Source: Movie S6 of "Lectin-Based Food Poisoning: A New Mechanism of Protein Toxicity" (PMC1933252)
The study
The authors wound the plasma membrane of cultured cells and excised gut tissue, by laser or by scratching, and test whether plant lectins, proteins that bind carbohydrates, affect how cells respond to the injury.

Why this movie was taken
It is one of a set of laser-wounding movies of BS-C-1 cells (a monkey kidney epithelial line) with or without calcium, or after one of four lectins. Here the cells were treated with soybean agglutinin (SBA). Green is FM 1-43, a dye in the medium that fluoresces only in membrane and does not cross an intact bilayer; in an intact cell it at first stains only the outer surface, and it can reach internal membrane through a disruption. Single confocal view at 37 °C. Arrows mark the laser sites (five here); wounds, circular profiles 6.7 µm across, are made at the second frame. The paper states 15 s between frames and 5 min in total, which does not exactly fit the 26 frames in the file. Scale bar 10 µm.

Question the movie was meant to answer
After laser wounding in SBA-treated cells, where does FM 1-43 staining change, how far does it spread, and does it continue over time?

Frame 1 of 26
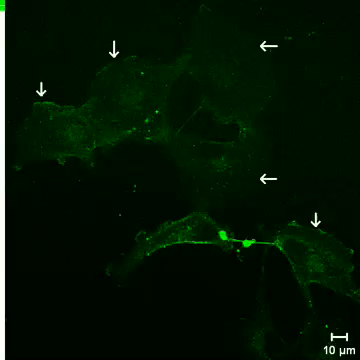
These BS-C-1 kidney epithelial cells are still unwounded, and their plasma membranes are keeping FM 1-43 outside. The dye stains thin, well-spread cells only faintly, more strongly along free edges and folds where membrane stacks up in the optical section, and no cell has a bright patch at an arrowed site. The upper cells form a loose group around a cell-free gap crossed by a fine membrane strand. Below, two cells are joined by a taut, strongly stained process carrying two intense bodies, perhaps blebs or membrane debris. Scattered puncta are probably endosomes that took up dye by normal endocytosis, or particles on the surface, so not all punctate signal means injury.

In other cells, calcium entering through a tear triggers exocytosis and membrane fusion near the wound, which lowers membrane tension and helps reseal it, typically within seconds to a minute or so. Soybean agglutinin binds galactose and N-acetylgalactosamine on surface glycans and, being multivalent, could crosslink glycoproteins and hinder that repair. The laser will test this: a resealed cell should show limited staining near the wound that then stops growing, whereas an open cell should keep admitting dye, which would spread through its internal membranes, including the endoplasmic reticulum and nuclear envelope.

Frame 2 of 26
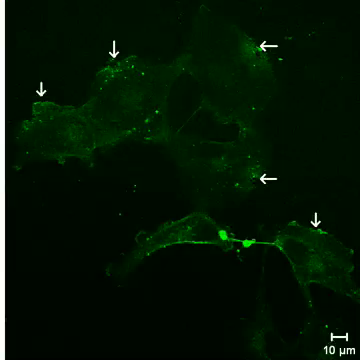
The laser has now torn the plasma membrane, and FM 1-43 is reaching membrane that was shielded a frame ago. The clearest breach is in the upper right cell: staining hugs the wounded margin around a bright spot and a small dark gap, probably where membrane was destroyed, and a diffuse haze reaches some 10-20 µm into the cell. That haze suggests dye has entered and is partitioning into the endoplasmic reticulum and other internal membranes.

The upper middle cell and the one at the lower of the two right-hand sites respond differently, with clusters of new puncta near the wound. These may be vesicles stained through the tear, vesicles exposed to dye by wound-triggered exocytosis, or membrane fragments; one frame cannot separate these. The far left cell gains only modest edge staining and puncta, and the lower right cell barely changes beyond a brighter spot at its margin.

Entry is local so far, with cell centres still dim. Whether SBA blocks resealing depends on whether these patches keep growing.

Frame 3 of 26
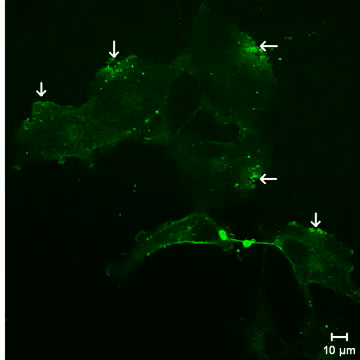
Four of the wounded cells are still gaining stained membrane about one frame after injury, so their tears have probably not fully sealed. In the upper right cell, the faint haze has become a bright, textured patch, with a dense band just inside the wounded margin and staining reaching along the edge on both sides. Signal beside the wound nearly doubles while the haze advances only about 3 µm, as expected if FM 1-43 binds the first internal membranes it meets, probably endoplasmic reticulum and vesicles, before much travels deeper. Vesicles gathering or fusing at the wound could add to the band.

The upper middle cell and the one at the lower right-hand site show denser clusters of puncta, with diffuse staining between them, which favours dye entry over scattered fragments alone. The lower right cell's marginal spot brightens and more than doubles in bright area, still hugging the edge. Only the far left cell holds steady after its first gain of edge stain and puncta. Membrane away from the wounds stays steady, so this is not general dye loading. Normal resealing can also take this long, so failure is not yet shown.

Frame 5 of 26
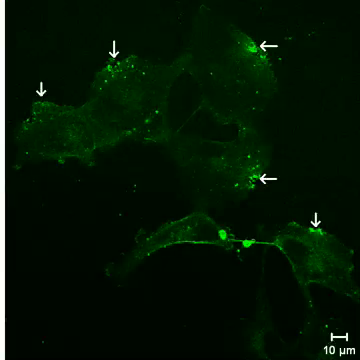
The wounded cells are passing the peak of dye entry, and most are now consolidating stained membrane at their tears. In the upper right cell, the haze within about 5-10 µm of the wound fades, though its outer limit hardly moves, while a compact, brighter mass forms against the margin, including a ring a few micrometres across. The ring may be a large vesicle made by membrane fusion, or membrane around the lesion; contraction of the cortex or a small focus change could also condense the patch.

The upper middle cell dims around its wound, so its puncta stand out as separate bodies of much the same number. The cell at the lower right-hand site is slightly behind: its bodies grow brighter and its haze spreads a few micrometres deeper. In the lower right cell the marginal patch brightens further, and a faint haze reaches inward from it for the first time, by roughly 10-15 µm, so dye has entered here too. The unwounded neighbour stays steady, so bleaching is unlikely to explain the fading.

Dye influx has probably slowed at two wounds and is only now peaking at two others, which argues against wide-open tears but leaves sealing unproven.

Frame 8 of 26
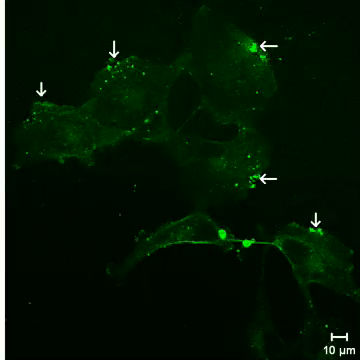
The wounded cells are holding the injury response at their margins: stained membrane condenses there while the diffuse stain around most wounds fades. In the upper right cell, the dark centre of the ring has filled in, leaving a solid, brighter mass a few micrometres across, and two neighbouring spots along the edge have joined into one short bar. Vesicles packing or fusing at the lesion, or membrane closing over it, could do this. So could continued dye binding to membrane already there, or a slight focus shift. The filling makes a lasting large vesicle less likely as the explanation for the ring.

The upper middle cell and the one at the lower right-hand site keep their discrete bodies as the haze between them fades, and the lower right cell's marginal patch stays at the edge while its haze dims. Trace staining does appear farther in, some 15-20 µm from the wound in the upper right cell and at the lower right-hand site. Dye that entered early and is now diffusing through connected internal membrane could explain it, as could a weak leak. The far left cell barely changes.

A freely open tear should be staining deeper membranes strongly by now, as the authors' calcium-free cells do at this stage, so entry is probably restricted. The upper right cell's brightening could still mean a slow leak.

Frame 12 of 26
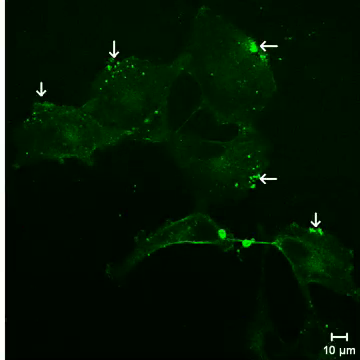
The wounded cells have largely reached a plateau: the stained membrane stays in place at the tears, and no bright FM 1-43 front moves inward from them. The upper right cell's mass lengthens along the margin to about 8 µm while the haze beside it changes little, which fits a slow local addition of vesicles or dye rather than open flow into the cell. At the lower right-hand site the stain around the bodies fades further. Bodies there and in the upper middle cell keep almost the same arrangement, as does the lower right cell's marginal patch. They are probably anchored in the cortex or at the surface instead of trafficking away.

A faint grainy signal continues to rise deeper in the lower right cell, near the nucleus, and very slightly in the body of the upper right cell. The unwounded neighbour's body does not brighten and even dims slightly, so general endocytosis of dye is not the obvious source. Dye that entered at the wound may be spreading thinly through internal membranes; a weak leak, injury-triggered endocytosis or focus drift could contribute.

This persistence favours restricted entry in SBA-treated cells. It does not prove sealing, because membrane near a small remaining hole could already be saturated with dye.

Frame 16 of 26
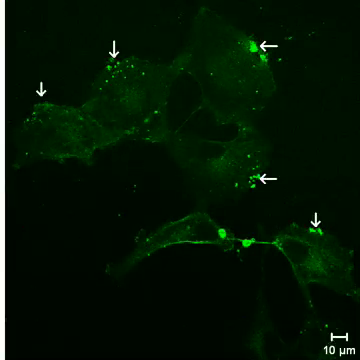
The wounded cells remain at their plateau, and only the upper right cell is still visibly remodelling its injured margin. There the main mass of stained membrane keeps nearly the same size. The smaller neighbouring deposit gathers from loose grains into a brighter, more compact body along the edge, growing from about 8 to 14 µm² in bright area, with no FM 1-43 front moving into the cytoplasm. Slow vesicle clustering or fusion, or cortical contraction drawing fragments together, could do this, and so could slight dye addition to membrane already there.

In the upper middle, lower right-hand and lower right cells, the stained bodies hold their places at the wounds, so they are not being rapidly cleared or trafficked inward. The faint signal deeper in the lower right and upper right cells still creeps up by a few per cent, far too little for an open tear, so a very slow leak or redistribution of earlier dye both remain possible.

Several more frames without a bright inward spread strengthen the case that these SBA-treated cells are restricting dye entry, probably by resealing, though the dye cannot exclude a very small residual leak.

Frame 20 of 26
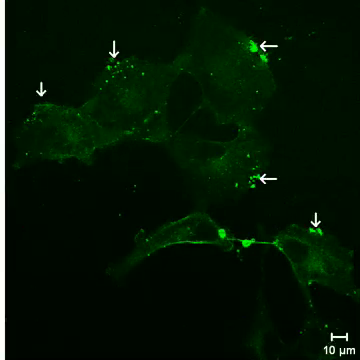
The wounded cells are still confining bright FM 1-43 staining to their injured margins, with almost no change in how far it reaches. In the upper right cell, a short prong becomes distinct on the main mass, along the edge where the stain had been fainter and grainier, while the haze beside it clears. The neighbouring deposit fills out a little farther along the edge, and the cytoplasm behind both stays dim. Because the total signal around this wound is no longer rising, the change is more likely membrane gathering or sharpening within the cortex than new dye coming in, although slow loading of membrane already there is possible. The core of the mass looks close to display saturation, so further uptake there could go unseen.

Bodies at the other wounds keep their arrangement. The unwounded lower left cell slowly reshapes a small looped protrusion on the edge of its body, beside the base of its tapering process, probably a ruffle, so membrane remodelling continues away from injury. This supports restricted entry under SBA, with slow local remodelling at one wound rather than a fully static plateau.

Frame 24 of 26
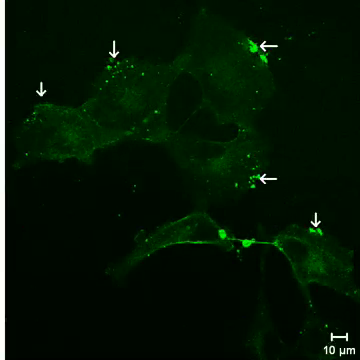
The upper right cell is still slowly reshaping stained membrane along its injured edge, without letting it spread inward. The prong on the main mass has become more solid and extends roughly 1 µm farther along the margin. The neighbouring deposit keeps its size as a tapered body along the same edge, while the haze behind both fades a little more. Total staining around this wound is not increasing, so membrane already stained is probably being drawn or packed along the cortex; dye slowly loading membrane there, through a tiny residual leak or from the outside, remains possible.

The other wounded cells keep their stained bodies in place, with no new front of FM 1-43 heading inward. Deposits this persistent mean the cells have not dispersed the stained membrane at the wound, although a confocal slice cannot tell surface folds from vesicles already taken in just beneath. Four wounds look stable and one is still changing shape rather than gaining stain. That argues against large open holes.

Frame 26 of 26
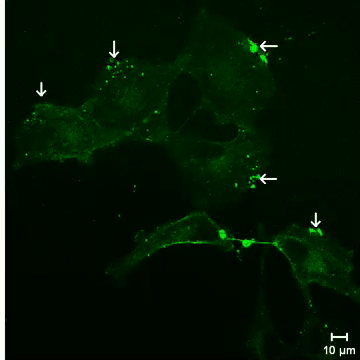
The wounded cells end the recording with bright FM 1-43 staining still confined to their injured margins and almost nothing changing. In the upper right cell, the main mass only becomes a little smoother and fuller where the prong joins it. The neighbouring deposit keeps its tapered shape, so the slow growth along the edge has nearly stopped. The bodies at the other wounds hold their places, and no cell shows a front of dye moving inward.

About six minutes after injury, staining is therefore local, formed mostly in the first few frames, and around the wounds it has since faded from its peak. That pattern fits SBA-treated cells that resealed, with stained vesicles or folded membrane left in the cortex. The authors' untreated cells with calcium look alike, whereas their calcium-free and concanavalin A-treated cells go on filling with dye. A tiny leak onto already saturated membrane cannot be excluded. The far left cell gave the weakest response, but it stained at once in frame 2 and still carries puncta around a notch in its margin, so it was probably breached slightly and sealed early. A modest slowing by SBA cannot be judged from a single field.

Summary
The plasma membrane of a BS-C-1 cell keeps FM 1-43 outside; a tear lets the dye bind internal membrane until repair closes the hole. In other cells, calcium entry drives that repair through exocytosis and membrane fusion.

Before injury (frame 1), no arrowed site had a bright patch. Taking 15 s per frame, all five wounds gained stain at frame 2, and brightly stained area peaked about 30 s after injury (frame 4, roughly 550 µm² in all), then halved by frame 26. In the upper right cell the near haze began to fade by 45 s (frame 5) as a compact mass formed at the margin, solid by 90 s. At the upper middle and lower right-hand sites haze faded to leave a similar number of separate bodies; the lower right cell's marginal patch peaked at 30–45 s; the far left cell gained least. From about 2.5 min (frame 12) most deposits held their places, while the upper right cell's were reshaped along its edge until about 5.5 min. The cells probably restricted dye entry early despite SBA.

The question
In SBA-treated cells, FM 1-43 staining changes at the wounded margins. In the upper right cell haze reaches about 12–16 µm at first (frames 2–3); it then fades, leaving a marginal mass about 8 µm long (frame 12). The lower right and lower right-hand cells also show faint haze some 15 µm inward by frame 5, then lose most of it near the wound. No cell fills with dye by frame 26. Strong staining does not continue: near-wound signal averaged over the five sites falls about 40% from its peak. What continues is reshaping of the upper right deposits (frames 12–24) and a slight rise of faint signal deep in some wounded cells.

Companion movies give the comparison. Untreated cells with calcium peak at the same frame and stay local, whereas calcium-free and concanavalin A-treated cells keep filling. The SBA cells therefore resemble resealing cells. Near-saturated signal could hide slow uptake, and one field cannot show a small delay.

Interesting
First, the upper right cell's early haze fades while a solid mass forms at its margin (frames 3–12). The cell may be gathering stained vesicles or endoplasmic reticulum into a plug, or its cortex may be contracting. I am fairly sure of the change, unsure of the cause; focus drift could contribute. Z-stacks with lysosome, ER and actin markers, with and without myosin inhibition, would test this.

Second, deposits later extend along this cell's edge, not inward: the smaller one nearly doubles in frames 12–18, then a prong lengthens by about 1 µm. Total stain there does not rise, which favours gathering of membrane over a leak. Meanwhile faint signal deep in the upper right, lower right-hand and lower right cells creeps up, though the unwounded lower left cell's body does not. Early dye spreading through internal membranes, a tiny leak or focus drift could explain this. A second, impermeant dye added at 3 min would detect a leak, and electron microscopy would show the deposits.

Third, wounds differ: one large mass, scattered bodies, a marginal patch, or a few puncta around a notch. Cell thickness, real breach size or bound SBA could explain this, but with five sites my confidence is low. Labelled SBA, calcium imaging and many calibrated wounds would separate these.

